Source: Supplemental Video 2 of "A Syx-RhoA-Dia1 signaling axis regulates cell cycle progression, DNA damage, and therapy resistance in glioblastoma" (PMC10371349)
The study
The authors use lentiviral shRNAs to lower Syx (gene PLEKHG5), a guanine nucleotide exchange factor that activates RhoA, in human glioblastoma cell lines, and test what it does in cell growth and the cell cycle.

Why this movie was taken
It is one of three live recordings made to watch cell division directly. It shows U251 human glioblastoma cells transduced with Syx-sh1, one of two independent Syx shRNAs, and selected with puromycin; the companion movies show the non-targeting shRNA control and the second Syx shRNA. Single panel: phase contrast (grey) overlaid with RFP-tagged histone H2B (red), which labels chromosomes. 20× phase objective, one image every 10 min for 24 h; clock at top left (00:00:00 to 24:00:00). Scale bar 50 µm. The authors scored the start of mitosis as a cell shrinking and rounding up, and its completion as the separation of two daughter cells.

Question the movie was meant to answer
Do Syx-shRNA cells enter and complete division during 24 h, and how long does any division take?

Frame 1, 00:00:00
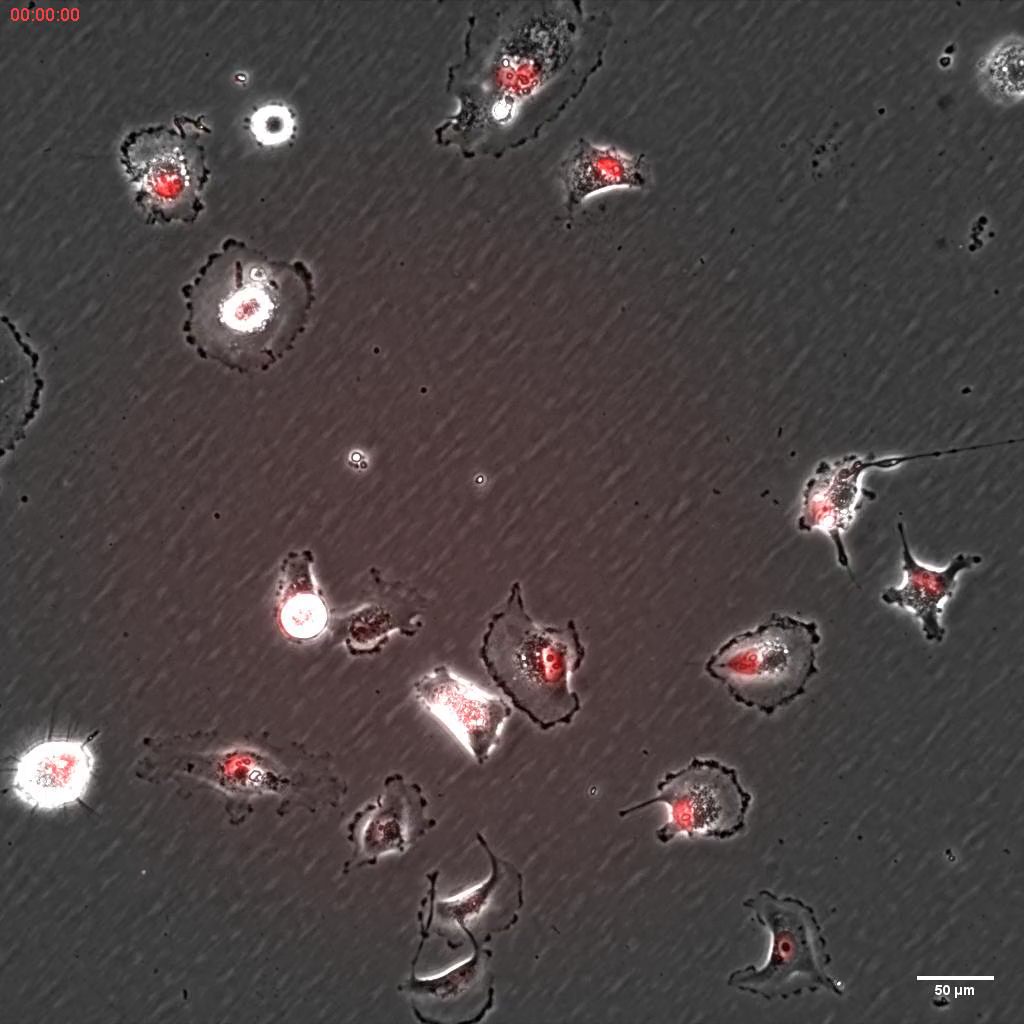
These are U251 glioblastoma cells growing sparsely on a flat substrate, with H2B marking their chromatin. Syx loads RhoA with GTP. Active RhoA drives actin assembly through formins and myosin II contraction through ROCK, the forces behind adhesion, mitotic rounding and the cytokinetic ring. In HeLa cells Ect2 is the exchange factor needed for timely rounding and for cytokinesis (PMC3763371), so Syx loss could instead act earlier, on growth and the decision to enter mitosis. The movie tests these alternatives: cells may never round, may round and stall, or may divide normally. In cultured human cells, rounding to separation usually takes about an hour or so, several frames here.

Most cells look to be in interphase: they are spread, many with broad ruffled lamellae, and several nuclei show H2B-poor holes that are probably nucleoli. A large spread cell at the top edge already holds two H2B-marked nuclei, so binucleate cells exist before recording starts. A few cells have drawn-out, thin processes, which would fit weak rear contractility, but no control is shown here. Two cells are candidates for mitosis: a phase-bright sphere still joined to a spread tail, and a rounded cell at the left edge held by fine radiating fibres, probably retraction fibres. Neither shows a clear metaphase plate, though the bright phase halo could hide one, so poor attachment or dying remains possible. No cell is visibly separating into daughters yet.

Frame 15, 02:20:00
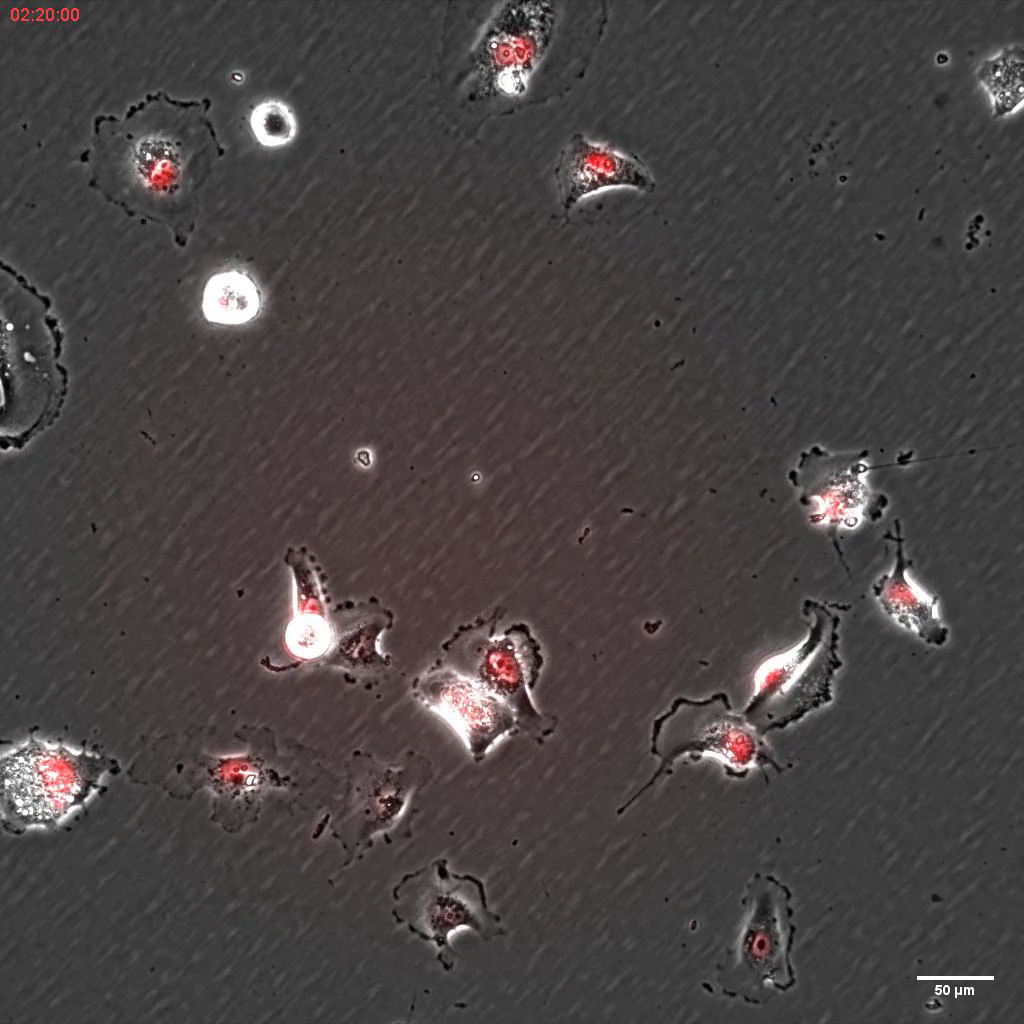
One cell probably enters mitosis here: the upper-left cell, whose centre is already raised and bright within a broad lamella at 00:00, pulls that lamella in and becomes a phase-bright sphere by 00:10. Syx-depleted cells can therefore still round up quickly, probably because another exchange factor such as Ect2 supplies RhoA activity. Large blebs swell at its edge between 00:50 and 01:20 and then shrink, so its cortex is contractile but unsettled. It is still a single sphere at 02:20, about two hours later, which would be slow for this division. The halo hides any metaphase plate, so mitotic delay and detachment or death both remain possible.

The two earlier candidates look weaker. The left-edge cell re-spreads by about 00:50 around one large H2B mass, with no visible division. The "tail" on the other sphere contains its own H2B signal, so the sphere may be a separate cell sitting on a spread one.

Interphase cells keep migrating. Two near the right meet at about 01:30–02:00, and the upper one then narrows and draws in its lamella, resembling contact inhibition of locomotion. Contractility is clearly not abolished, although its partner's thin process stays anchored.

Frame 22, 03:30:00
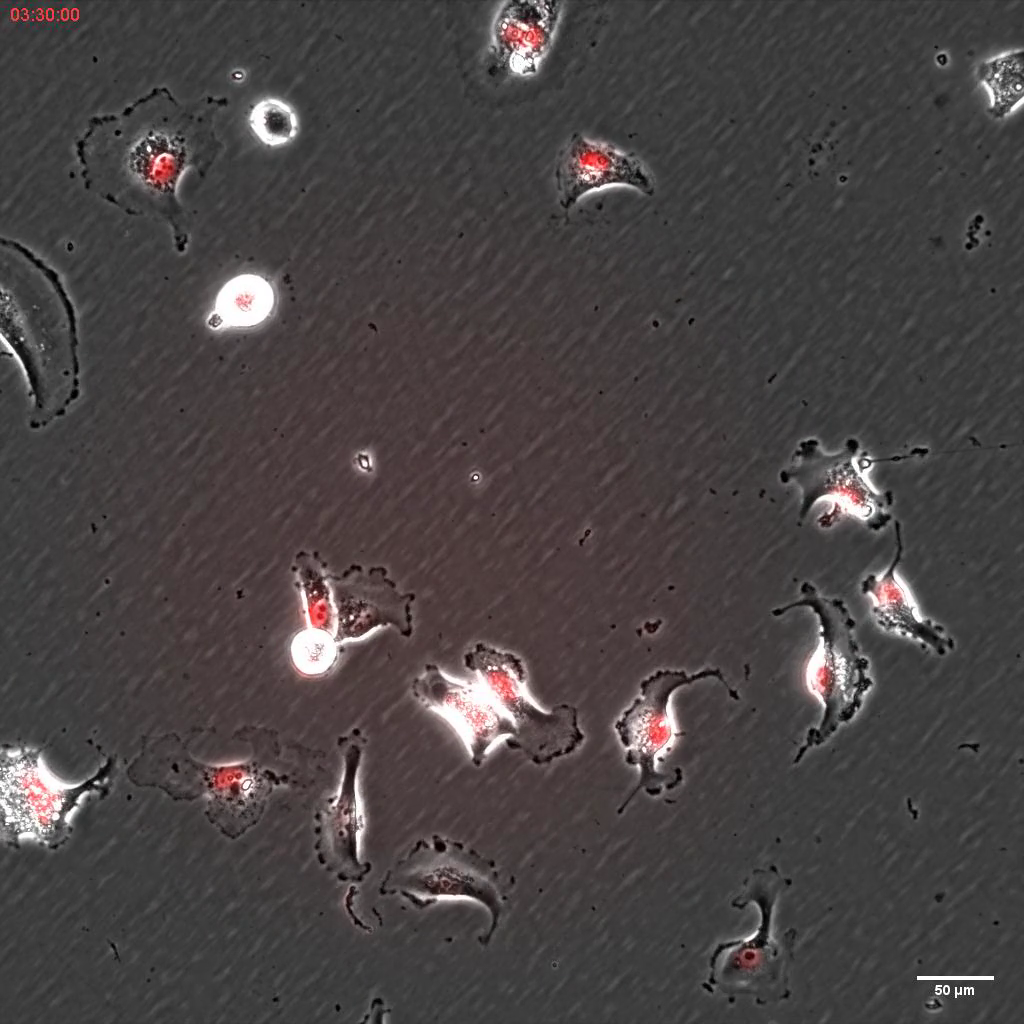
No cell completes division in this interval. The upper-left sphere has now stayed round for just over three hours, well beyond the usual hour or so. Its H2B signal is a small central patch with no resolvable plate or separated chromosome sets, and a small bud persists at its edge from about 03:10. A spindle-checkpoint arrest could hold a cell this way, but failed adhesion or early death fits equally well, so its earlier label as a probable mitotic entry should be weakened.

The sphere farther down shifts along its neighbour, whose intact nucleus is now clear, supporting two separate cells.

The touching pair on the right breaks apart between 02:40 and 03:00, thinning to a strand that is gone by 03:30. Each now has its broad lamella facing away from the other, strengthening the case for contact inhibition. Several other cells adopt crescents with smooth concave rears, so front–rear polarity and rear contraction, probably actomyosin-driven, still operate despite the Syx shRNA.

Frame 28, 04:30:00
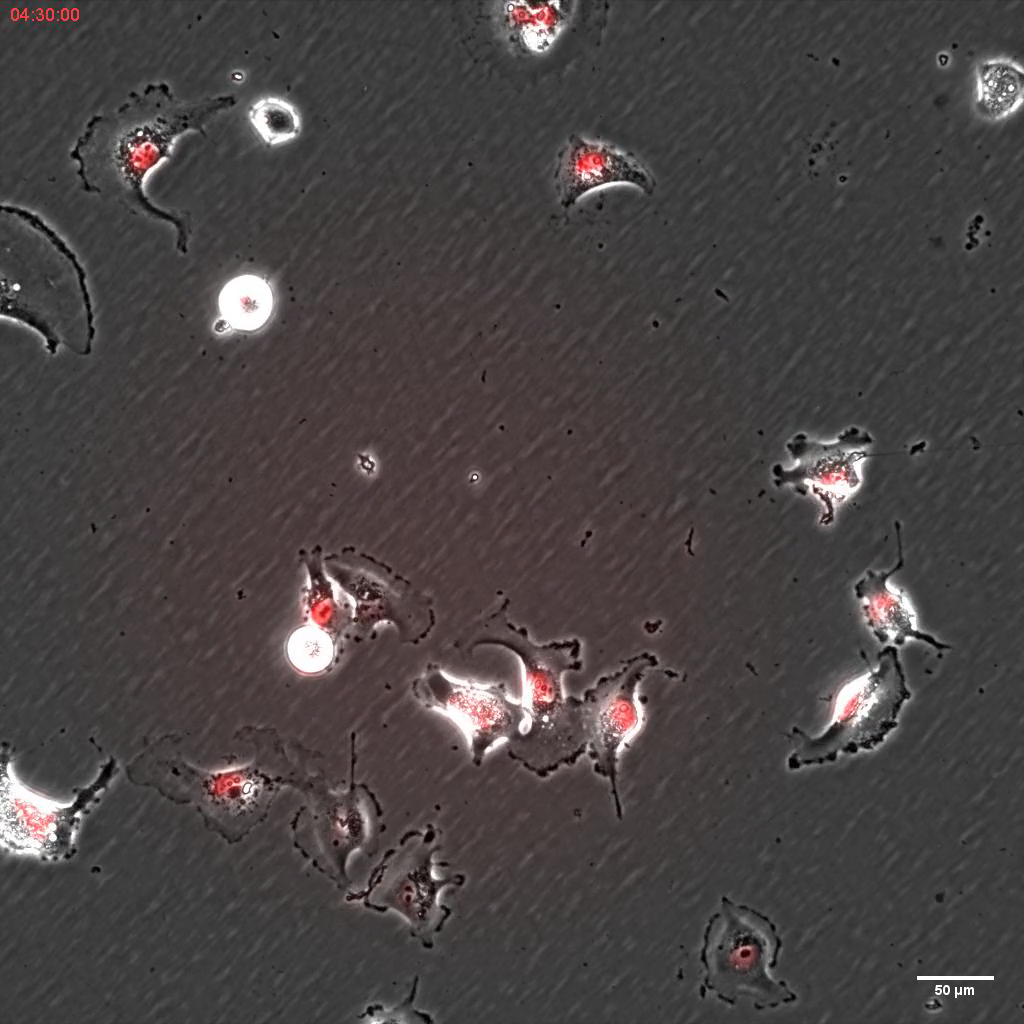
Division still does not occur, while the cells' migration machinery keeps working. The upper-left sphere has now been round for over four hours with its bud intact, and its H2B remains a small central patch without resolvable plate or separated sets. Prolonged arrest and a dying or poorly attached cell both remain possible. A cell at the upper right edge pulls in its corners and becomes rounder, but without visible H2B or strong phase brightness it is only a weak mitotic candidate.

Elsewhere, cells remodel within tens of minutes. The lowest cell withdraws its long upper arm between 03:30 and 04:00 and spreads compactly, and the upper-left spread cell becomes a concave-backed crescent. Both changes probably combine adhesion release with actomyosin contraction, so residual Syx or other RhoA activators may suffice here. Near the centre, two lamellae meet by about 04:20–04:30; neither has clearly retracted yet, so contact inhibition cannot be judged for this pair.

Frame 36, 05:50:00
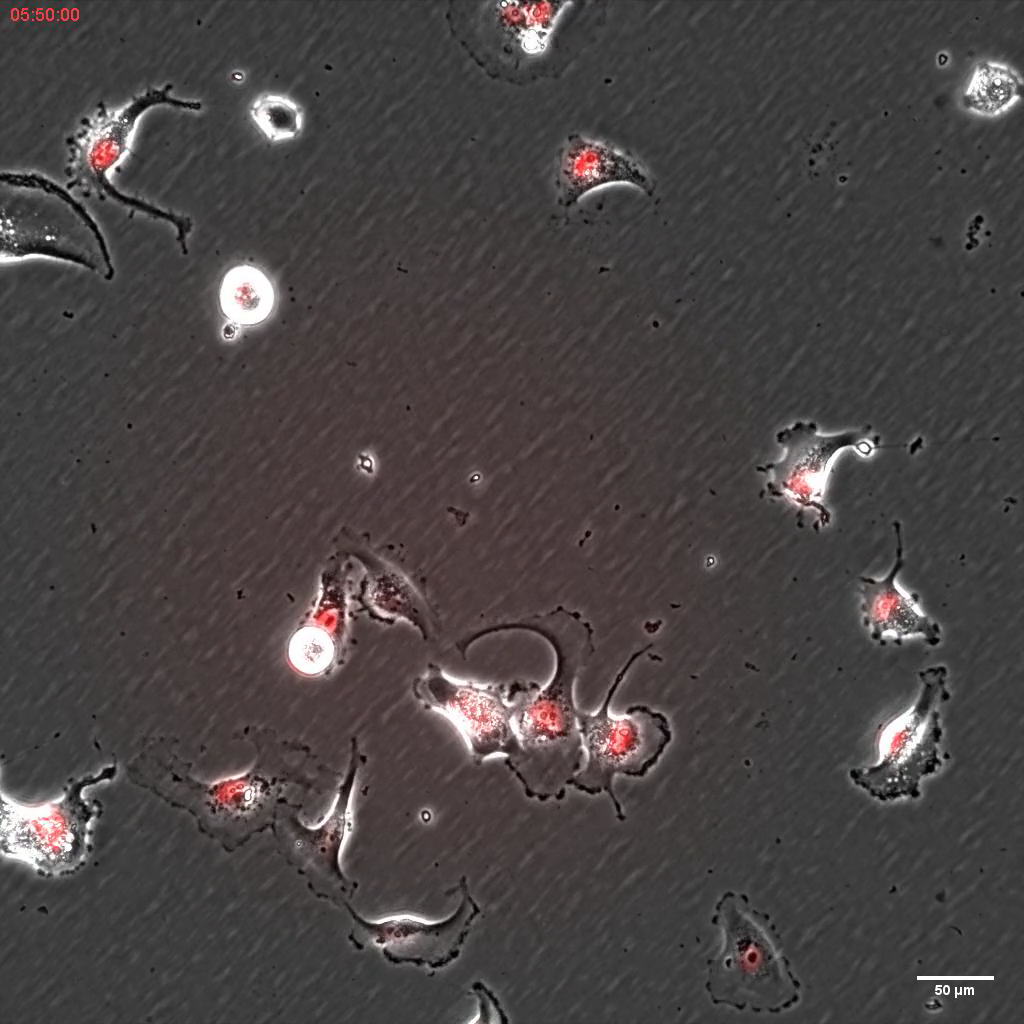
Still no cell divides, and migration remains the system's main activity. The upper-left sphere has now been round for about five and a half hours, with its bud and small H2B patch but no resolvable plate or separated sets. Prolonged arrest and a failing cell remain indistinguishable. The upper-right-edge cell stays angular rather than becoming a sphere, so its weak mitotic candidacy fades.

The central pair's contact is now followed by repolarization: from about 05:00 the right-hand partner grows a new lamella away from its neighbour, while its upper arm thins to a strand. This fits contact inhibition of locomotion, probably with Rac-driven protrusion at the free edge, although the two cells still touch.

The lower right-hand cell's long arm thins gradually, then withdraws between 05:40 and 05:50. Such abrupt recoil suggests adhesions giving way under stored tension, so Syx-shRNA cells can still release a tail. The lowest cell becomes a crescent by about 05:10, its lamella facing away from its upper neighbour.

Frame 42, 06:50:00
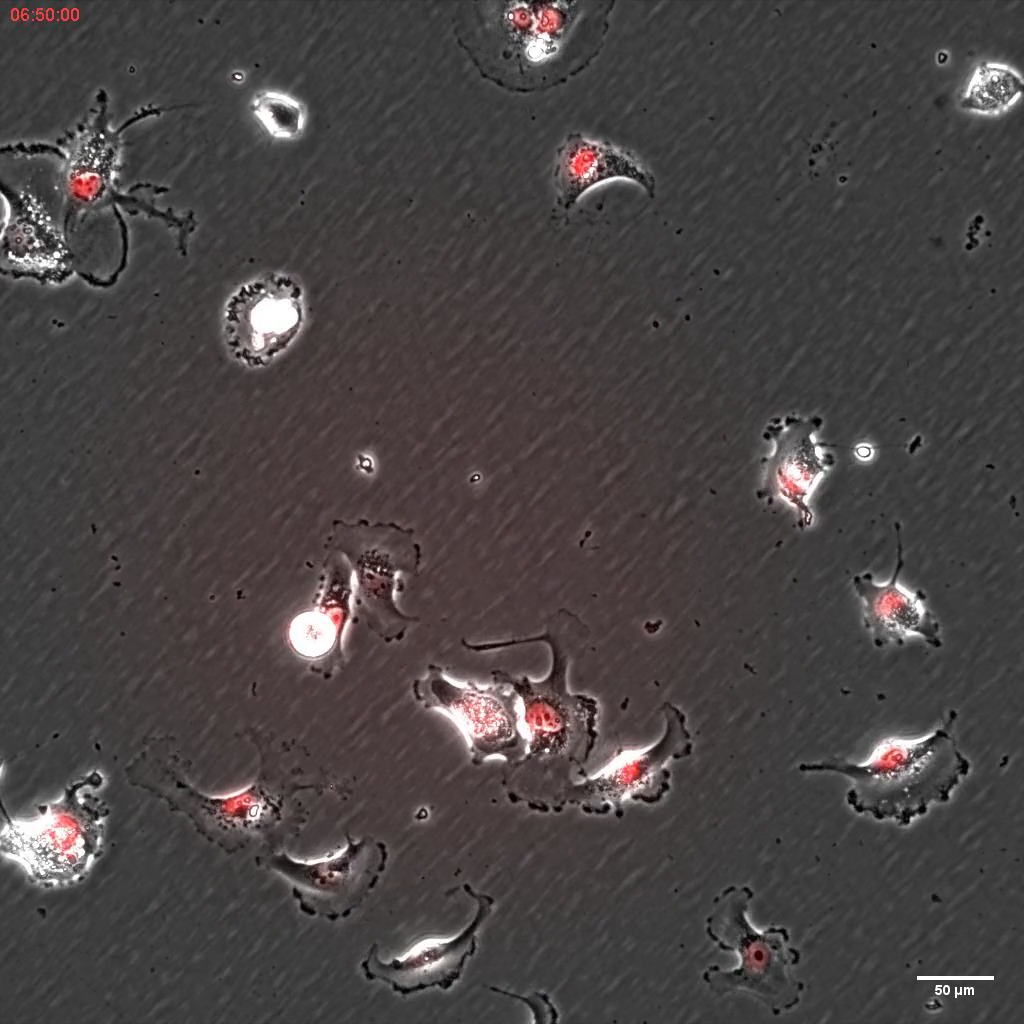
The long-rounded upper-left cell leaves its rounded state without visibly completing division. Its smooth sphere deforms at 06:00, then elongates and bulges at one end through 06:40, and by 06:50 a ruffled lamella surrounds one phase-bright body. It had been round for about six hours. Elongation and bulging before re-spreading would fit mitotic exit, when the cortex softens and adhesions rebuild. No two separate daughters appear, so failed cytokinesis or slippage out of a checkpoint arrest is possible. At 06:30 H2B may form two small patches, but the halo prevents calling them segregated chromosomes. A non-mitotic cell finally reattaching also fits; the new adherent lamella argues against the death I had kept open. The lower sphere stays round.

Elsewhere, the right-hand member of the central trio withdraws its upper arm by 06:20 and becomes a crescent, and the cell at lower left does the same after about 06:10. Both broad fronts face away from their neighbours, strengthening contact inhibition with working rear contraction.

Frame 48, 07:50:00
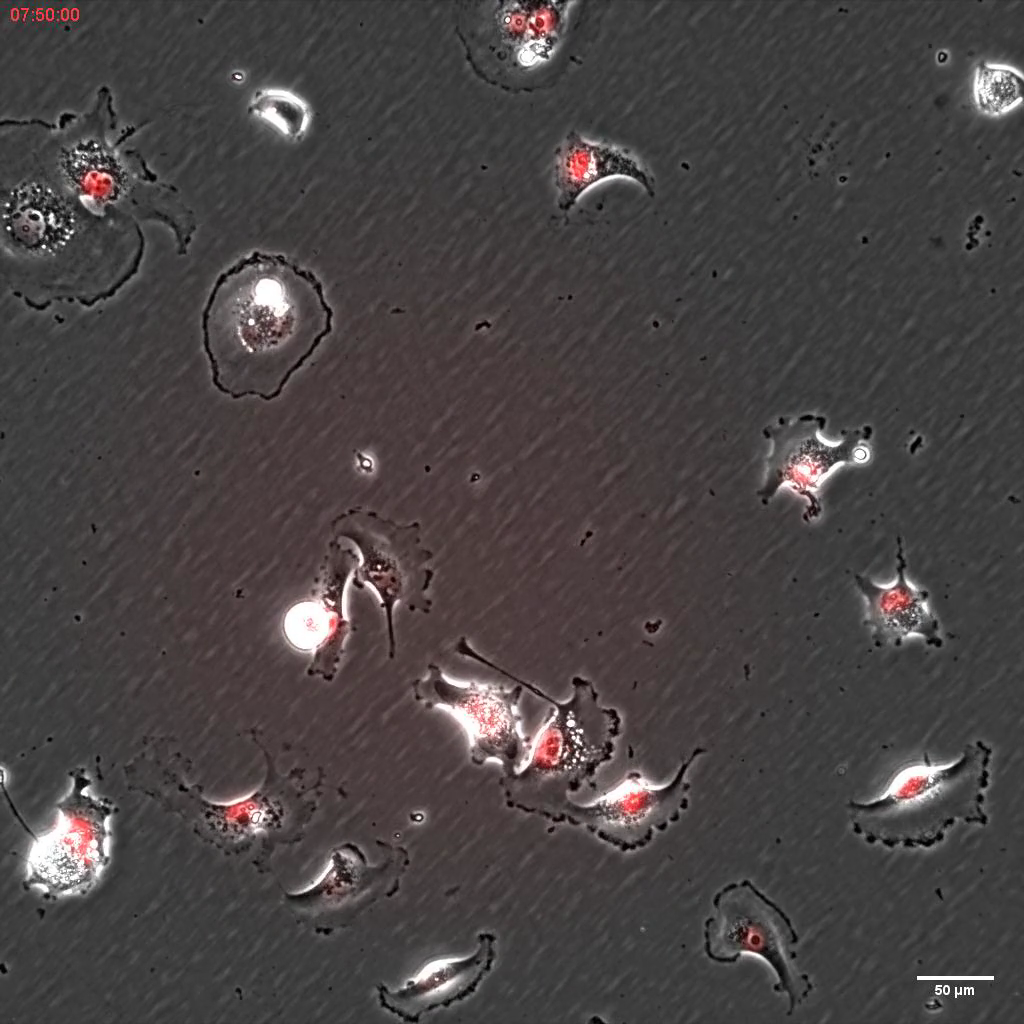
The upper-left cell finishes spreading as one cell that now seems to hold two nuclei. Its ruffled skirt becomes a smooth-edged, nearly complete ring of lamella by about 07:10 and keeps widening to 07:50, while the bright body flattens into a granular centre. Such all-round spreading probably reflects Arp2/3-driven protrusion with new adhesions, before polarity is set. As the halo clears, two faint H2B patches lie side by side in the centre from about 07:30. With the two possible patches at 06:30 and no second adherent daughter, this favours chromosome segregation without completed cytokinesis, although one lobed nucleus after slippage remains possible. A compact phase-bright sphere stays on the body. It forms from the bulging end of the rounded cell, while the earlier bud remains a separate small ring beside it; both H2B patches lie outside the sphere, so it is probably a bulge of cytoplasm, though its brightness could hide H2B. The lower sphere has now stayed round for nearly eight hours.

Migration continues elsewhere. The lower right-hand cell snaps in its side arm between 07:00 and 07:10. The middle cell of the central trio draws in its upper arm from 07:20 to 07:40, leaving one branch as a straight, probably taut tether, and extends lamella to its free side. The lowest right-hand cell changes from several lobes to one front with a tail, so Syx-shRNA cells can still establish a single front–rear axis.

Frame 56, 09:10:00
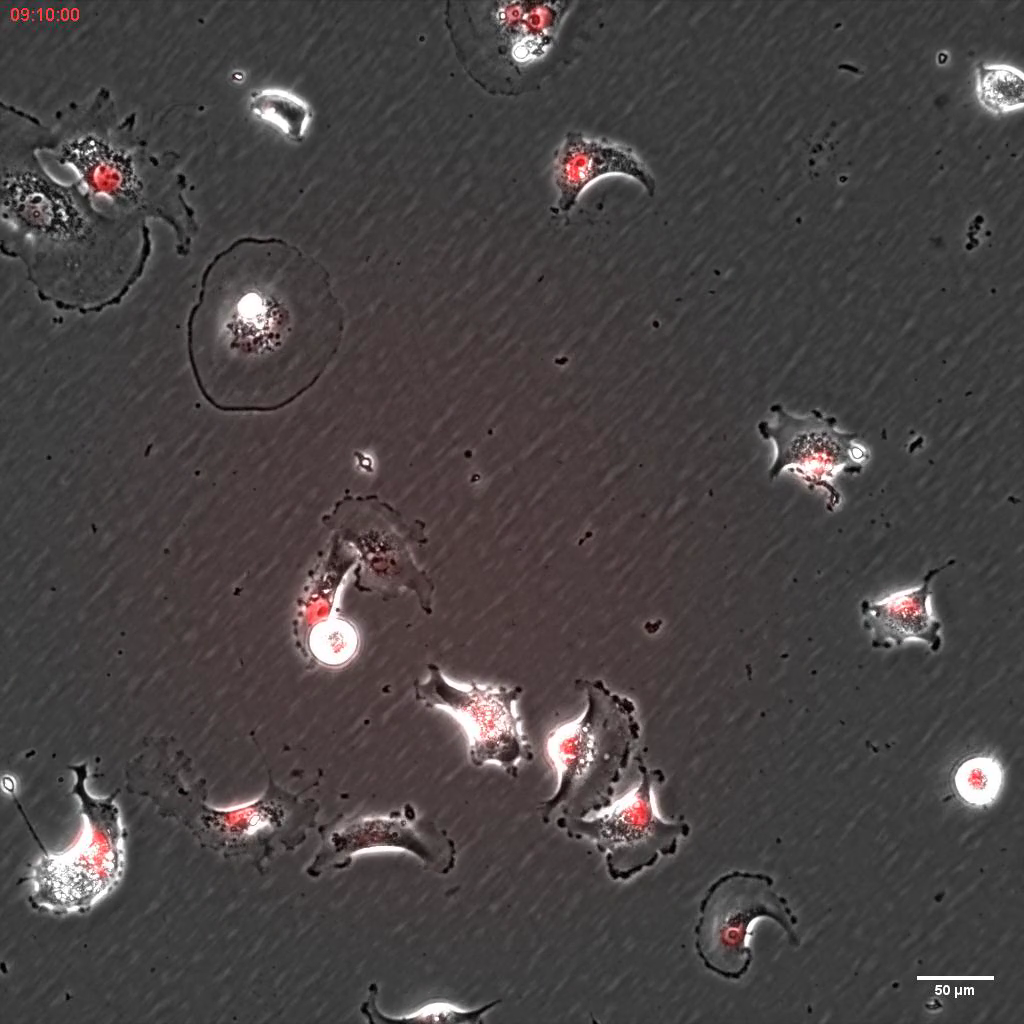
The strongest mitotic candidate so far rounds up here. The crescent cell at the lower right narrows its broad lamella by 08:30–08:40, has mostly contracted by 09:00 with a few thin processes left, and is a phase-bright sphere by 09:10. Its elongated H2B signal becomes a small central patch, which fits chromosome condensation, though the halo hides any plate and detachment isn't excluded. By the authors' criterion, mitosis would start at about 09:00. Rounding within about 30 minutes implies adequate cortical contractility, probably from Ect2-driven or residual Syx-driven RhoA activity.

The upper-left cell keeps spreading into a smooth disc, its bright sphere still attached and no second adherent daughter visible. The lower sphere, round for over nine hours, slides along its neighbour without dividing.

The central trio's middle cell loses its tether between 08:00 and 08:20, then becomes a crescent and separates from its left neighbour, strengthening contact inhibition with working rear release.

